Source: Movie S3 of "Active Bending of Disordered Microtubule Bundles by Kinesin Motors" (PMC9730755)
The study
The authors rebuild active networks in vitro from purified parts: Taxol-stabilised porcine brain microtubules, bundled by the depletant PEG, and kinesin-1 (K401) motors joined into clusters by streptavidin and powered by ATP. They examine the dynamics of single bundles and of the motor clusters inside them.

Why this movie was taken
It belongs to the single-cluster part, which uses the undiluted mixture in a sealed chamber, with some bundles adhering to the glass. Clusters were made with Cy3-labelled streptavidin so that motors appear as bright spots; tubulin was partly HiLyte488-labelled. The view is a single greyscale panel; which channel is displayed is not stated, but it is probably the motor label. The blue dot and line appear to be a tracking overlay on one cluster. Fluorescence microscopy; 110 frames, with a printed clock running from 00:00:00 to 00:01:49, about 1 s per frame. Scale bar 5 µm.

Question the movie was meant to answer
How does an individual kinesin cluster move over time within a microtubule bundle?

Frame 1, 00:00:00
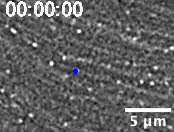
Kinesin-1 K401 motors, joined into clusters by streptavidin, work here inside bundles of Taxol-stabilised microtubules that PEG holds side by side by depletion. Each motor converts ATP hydrolysis into 8-nm steps toward a microtubule's plus end; unloaded kinesin-1 typically runs at several hundred nanometres per second in other assays. Because a cluster carries several motors, it can grip two filaments at once. Between antiparallel microtubules its motors pull in opposite directions and slide the filaments apart; between parallel ones it can walk along with little sliding. A cluster in a mixed-polarity bundle might therefore run, stall in a tug-of-war, reverse after switching filaments, or be carried by a sliding microtubule. The movie follows one cluster to see which of these it does.

At the start, the clusters are scattered as compact spots among a weaker grainy signal, assuming this is the Cy3-streptavidin channel. Their unequal brightness probably reflects differing streptavidin content or focus. Some spots and faint streaks line up in shallow, roughly parallel rows, most clearly to the right of the tracked cluster, suggesting motors bound along bundles. The marked cluster has no trail yet, so its motion, and whether its motors are engaged, cannot be judged.

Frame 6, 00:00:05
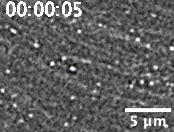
The clusters divide into moving and nearly stationary populations. One near the right edge leaves a neighbour that stays put and runs about 2 µm along the shallow axis of the rows, toward the tracked cluster's side, at roughly 0.4 µm/s. Another, lower down, barely moves for the first second, then travels about 1.5 µm the opposite way at around 0.3 µm/s. Steady, directed motion at these speeds fits ATP-driven kinesin-1 rather than diffusion. Opposite directions along a common axis suggest mixed microtubule polarity, although sliding microtubules could also carry clusters.

The tracked cluster creeps only about 0.4 µm, in the same direction as the first runner and mostly in the first 3 s, averaging below 0.1 µm/s. It is therefore not running freely: its motors may be opposing one another across antiparallel filaments, or held by a bundle stuck to the glass. Several clusters near the second runner hardly shift, so whole-field drift cannot explain the runs. Five seconds is too short to tell stalling from slow transport.

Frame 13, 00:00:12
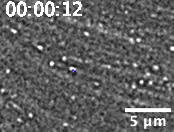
The tracked cluster stays essentially arrested: it ends within about 0.1 µm of its 5 s position, so its earlier creep has stopped. Two close neighbours also hold still. Its motors may be locked in a tug-of-war between antiparallel filaments or held by a glass-bound bundle. It need not be idle, however: clusters of K401 can bind adjacent microtubules and slide them, depending on their relative polarity (PMC10165807), and one pushing two antiparallel filaments apart could itself stay in place. Lack of motion alone cannot distinguish these.

Other clusters show that direction is not fixed. Up and to the right of the tracked cluster, two clusters run side by side toward its side at 0.4–0.5 µm/s until 8 s, with nearly constant spacing. By 10 s the upper, brighter one has reversed; it passes its partner and returns about 1.4 µm, while the partner slows but keeps its heading. To the left, another cluster backs up about 0.2 µm, then travels about 0.7 µm the other way.

Because kinesin-1 walks only plus-endward, these reversals probably reflect a switch to an oppositely oriented microtubule, or a sliding filament changing direction. The pair's split argues against one rigid carrier moving both.

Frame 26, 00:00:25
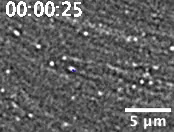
The tracked cluster holds at one site for most of this interval, then is jolted. From 12 to about 22 s it stays within roughly 0.1 µm; by 24 s it is about 0.3 µm further back, the way it first crept, and by 25 s it is returning. It is still about 0.4–0.5 µm behind its first position. Its two near neighbours stay put, so the jolt is local. A sudden shift and return suggests a hold under tension, as when opposed motors let go and regrip, although a brief slide of its filament would look the same.

Arrest elsewhere is not permanent either. The cluster near the upper left corner sits still until about 22 s, then moves roughly 0.5 µm along the bundle axis within 3 s. Its motors may have won a tug-of-war, or its microtubule may have started sliding. In the upper right pair, the brighter cluster runs back about 0.6 µm between 14 and 17 s while its partner shifts nearly as far the same way; both then recover about 0.2 µm by 21 s. These matched steps, unlike their earlier split, suit a shared filament sliding back and forth, though independent stepping is not excluded.

Below and right of the tracked cluster, another spot runs about 0.6 µm in the final 2 s. ATP-driven motion therefore continues, which argues against general fuel exhaustion as the cause of the arrest.

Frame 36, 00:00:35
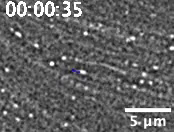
The tracked cluster escapes its arrest and advances in bursts, in the direction opposite to its early creep. It moves about 0.7–0.8 µm between 25 and 27 s (roughly 0.4 µm/s), creeps only about 0.25 µm further until 33 s, then gains about 0.25 µm in the same direction by 35 s. The overlay partly covers the cluster, so distances are approximate. The earlier hold was therefore reversible, not permanent.

The fast phase matches the other running clusters, suggesting motors stepping at near their working speed between stalls. Motors gripping opposing microtubules probably let go, freeing the others to walk, and re-engaged during the slow phase. A sliding microtubule carrying the cluster remains possible, but its two near neighbours stay put, ruling out drift and movement of everything nearby as one piece. Its path runs nearly parallel to a faint line just above it, probably a microtubule or bundle.

Elsewhere, the brighter cluster of the upper right pair closes about 0.3 µm on its partner after 30 s, so such stop-and-go motion is not unique to the tracked one.

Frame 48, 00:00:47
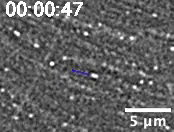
The tracked cluster keeps advancing in the same direction, but now moves forward under restraint rather than running freely. It covers about 1.3 µm in 12 s, mostly in the first 6 s (roughly 1 µm, about 0.15 µm/s), pauses between 41 and 43 s, then creeps about 0.3 µm further. It has not visibly reversed since its escape at 25 s and is now about 2.5 µm from the site where it was held, or about 2.1 µm beyond its first position. A persistent heading suggests its motors favour one microtubule polarity, while brief binding to opposing filaments probably acts as a brake. A slowly sliding microtubule carrying it would look similar. Its two near neighbours barely move, so this is local transport.

In the upper right pair, the brighter cluster holds nearly still while its partner withdraws about 1 µm by 43 s, then recovers roughly 0.3 µm by 47 s. Clusters this close thus move independently here, which supports local differences in motor engagement or filament motion.

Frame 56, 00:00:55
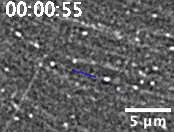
The tracked cluster is still being transported the same way and has sped up again. After holding still until 48 s, it moves about 0.65 µm by 50 s (near 0.3 µm/s), pauses for a second, then gains about 0.9 µm by 55 s. It now lies about 3.9 µm from its holding site; the drawn trail stopped extending after about 50 s, so its later travel is read from the cluster itself. This fits motors favouring one microtubule polarity, with brief restraint.

One previously stationary neighbour also escapes its hold, travelling about 1.1 µm the same way by 51 s beside a faint line, probably a microtubule or bundle, then mostly stalling. Microtubule sliding could move both clusters, but their mismatched pauses argue against one rigid carrier. The other neighbour remains fixed, while a dim spot just below shifts about 0.4 µm the opposite way, consistent with mixed polarity or opposite sliding.

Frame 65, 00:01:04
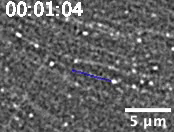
The tracked cluster is still carried along the same axis and direction, but its drive alternates with near-arrest. It holds still for about 1 s, advances roughly 0.7 µm between 56 and 60 s (about 0.2 µm/s), then gains only about 0.2 µm in the next 4 s. It is now about 4.8 µm from its holding site, and the trail has caught up with it, confirming that this is the same cluster. Since its escape it has averaged only about 0.12 µm/s, far below its fastest bursts, which fits motors favouring one polarity while intermittent binding to opposing filaments probably brakes them.

Ahead and slightly above, another cluster stays near one place until about 58 s, then moves about 0.9 µm the opposite way by 64 s, fastest (near 0.3 µm/s) at 60–62 s. Opposite runs so close together again favour antiparallel tracks, though sliding microtubules could carry either cluster. The neighbour that escaped earlier has stalled, shifting only about 0.15 µm.

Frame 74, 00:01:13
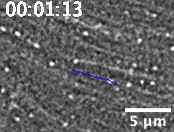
The tracked cluster finally reverses, so its transport is bidirectional rather than a long run with a brake. It gains another 0.5 µm or so by 67 s, reaching about 5.3 µm from its holding site, or about 4.8 µm from its first position. By 69 s it has lost about 0.85 µm, at 0.4–0.5 µm/s. It then seems to regain about 0.2 µm by 71 s and slips back again, ending beside its own trail about 4.4 µm from the holding site. The fast phase is within kinesin-1's range.

Kinesin-1's own backward movements are brief slips of about 8 nm or a few multiples of that, seen mainly under high load (PMC7732724), so they cannot give a retreat this long and fast by walking. Its motors have probably switched to an antiparallel microtubule, or the filament carrying it has been pulled back. Sliding gains some support from the cluster just ahead, which shifts about 0.6 µm the same way between 64 and 70 s, fastest at 68–70 s. That cluster starts creeping back while the tracked one is still advancing, however, which argues against one rigid carrier. Nearby spots that hold still still rule out drift.

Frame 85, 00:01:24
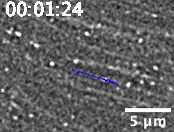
The tracked cluster remains in bidirectional transport, now changing direction twice within seconds. It creeps back about 0.5 µm by 77 s and another 0.3 µm by 78 s, reaching roughly 3.6 µm from its holding site. It then recovers about 0.8 µm by 81 s (near 0.3 µm/s) and gives back about 0.6 µm by 83 s, ending near 3.8 µm. The overlay now retraces the return path, confirming the earlier reversal but partly hiding the cluster, so these distances are approximate. Its motors are probably alternating between antiparallel microtubules.

The cluster just ahead stays put this time, weakening the idea that one sliding filament carries both, although sliding of a separate filament remains possible.

In the upper left, a cluster makes a similar excursion: it runs about 0.85 µm between 78 and 80 s (near 0.4 µm/s) toward a fixed neighbour, then backs off about 0.4 µm by 84 s. The fixed neighbour rules out drift, and reversals therefore appear common in this network.

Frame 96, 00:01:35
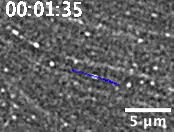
The tracked cluster shuttles without net progress until about 92 s, then makes a second sustained retreat. Around 87 s it steps back about 0.5 µm and regains that by 89 s, so it is not firmly locked. From 92 to 95 s it then covers roughly 1.3 µm (near 0.4 µm/s), ending about 2.6 µm from its holding site, about half its farthest advance. The return is about as fast as its quickest outward burst, which fits motors walking actively on an oppositely oriented microtubule; speed alone does not exclude passive recoil. The indecisive phase before it was probably a tug-of-war that this set of motors finally won. The cluster just ahead and nearby spots stay fixed, so drift cannot explain the return, though sliding of the cluster's own filament still could.

In the upper left, one elongated spot resolves into two clusters by 91 s. One stays while the other runs about 0.9 µm by 93 s (near 0.45 µm/s) toward the fixed neighbour, along a faint line that is probably their shared microtubule or bundle. By 95 s the runner is no longer separate, and the neighbour looks larger, so it probably caught up with it; a quick reversal to a dimmer spot behind cannot be excluded.

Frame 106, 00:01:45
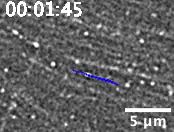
The tracked cluster finishes its second retreat and locks again. It moves back about 0.8 µm by 97 s (near 0.4 µm/s), then holds within roughly 0.2 µm until 105 s, about 1.8 µm from its holding site. It has now given up about two thirds of its farthest advance. Its motors probably kept walking on the oppositely oriented microtubule until others gripped an opposing filament and restored a tug-of-war; a sliding filament that jammed would look the same. The overlay still partly hides it.

About 4 µm to the side, another cluster makes a complete round trip. It runs about 0.85 µm the way the tracked cluster first advanced between 99 and 102 s (near 0.3 µm/s), pauses for about a second, then returns to within about 0.1 µm of its starting point by 105 s, at about 0.4 µm/s. The somewhat faster return could be a less-restrained run on an antiparallel track, or recoil of a strained filament. Nearby clusters hardly shift, ruling out drift. ATP-driven motion evidently persists while the tracked cluster is held.

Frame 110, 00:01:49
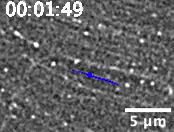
The tracked cluster stays locked to the end of the movie. It remains within about 0.2 µm of its 105 s position, so this hold has lasted roughly 12 s, and the reappearing marker puts it about 1.9 µm from the site where it was first held. A renewed tug-of-war, a jammed filament, or steady sliding of two antiparallel filaments past a cluster that stays in place would all look like this. Nearby clusters creep only slightly: one above and ahead of it shifts about 0.2 µm the way the tracked cluster first advanced, and another at the upper right moves about as far the opposite way. Uniform drift therefore does not explain them, though shifts this small are weak evidence of active stepping.

Over the whole record, the cluster crept back and was held until 25 s, advanced in bursts to about 5.3 µm from that site, reversed, shuttled, and gave back roughly two thirds of its advance before stopping. Its motors probably switch between antiparallel microtubules, with opposing grips producing the stalls. Because filament polarity and sliding are not resolved here, transport by a moving microtubule remains possible.

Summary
Kinesin-1 motors step toward microtubule plus ends using ATP. Streptavidin joins them into clusters that can grip several microtubules in a PEG-held bundle, so a cluster in a mixed-polarity bundle can walk, stall when its motors oppose each other, stay in place while sliding two antiparallel filaments apart, or be carried by a sliding filament. The tracked cluster crept back about 0.4 µm in the first 5 s and was then held until 25 s, apart from a brief backward jolt at 22–24 s. It advanced in bursts of about 0.2–0.4 µm/s separated by pauses, reaching about 5.3 µm from that holding site (4.8 µm from its first position) near 67 s. It reversed by 68 s, at 0.4–0.5 µm/s, shuttled back and forth without net progress from about 78 to 92 s, retreated again at about 0.4 µm/s until 97 s, and stayed locked about 1.9 µm from the holding site until 109 s. Other clusters ran both ways along the same axis, reversed or stayed fixed, so drift does not explain the motion. Continuing runs show that ATP had not run out. Switching between antiparallel microtubules, with tug-of-war stalls, probably explains the behaviour, but filament polarity was not seen.

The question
An individual cluster moves intermittently and in both directions along one nearly straight path: it holds for seconds to tens of seconds, runs at motor-like speed, and can reverse. The movie answers how this cluster moves clearly, but why it does so only partly. The 25 s frame shows the arrest, 55 s the advance, 84 s the cluster back along its own trail, and 109 s the final hold. Reversal comes from the 67–70 s and 92–97 s frames. Active walking, filament sliding and glass adhesion cannot be separated without seeing the microtubules; sliding deserves weight, because microtubules in depletant-bundled films driven by kinesin-1 clusters do move apart (reported in PMC11268426). One tracked cluster, partly hidden by the overlay, cannot show how typical this is: in two companion movies the marked clusters are slower, one working about 3.7 µm one way over more than two minutes and the other shifting about 1.6 µm in its first half-minute with little net change over the next minute.

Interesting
1. The cluster returns along nearly the same line it went out on. Antiparallel microtubules may lie within one bundle, closer than the microscope resolves. The path overlap is clear; its cause is moderately likely. Polarity-marked microtubules imaged with the motors would test this.

2. Some clusters, such as one near the start of the tracked path, hardly move for the whole movie while others pass nearby. They could be glass-bound, inactive, balanced in a tug-of-war, or sliding antiparallel filaments while staying in place, and might act as crosslinks that resist sliding. Their immobility is clear; the role is a guess. Pulling them with an optical trap, or changing ATP and surface passivation, would distinguish these.

3. At about 46–55 s a thin straight line several micrometres long crosses the bundle axis at lower left, and a similar line recurs, shifted to the side, at 71–75 s; a companion movie shows one too. It may be a motor-decorated microtubule or thin bundle swinging or drifting through the focal plane. I have low confidence, since the channel is uncertain. Two-colour imaging could show whether it is a microtubule, and whether clusters on such a filament help it join a bundle.

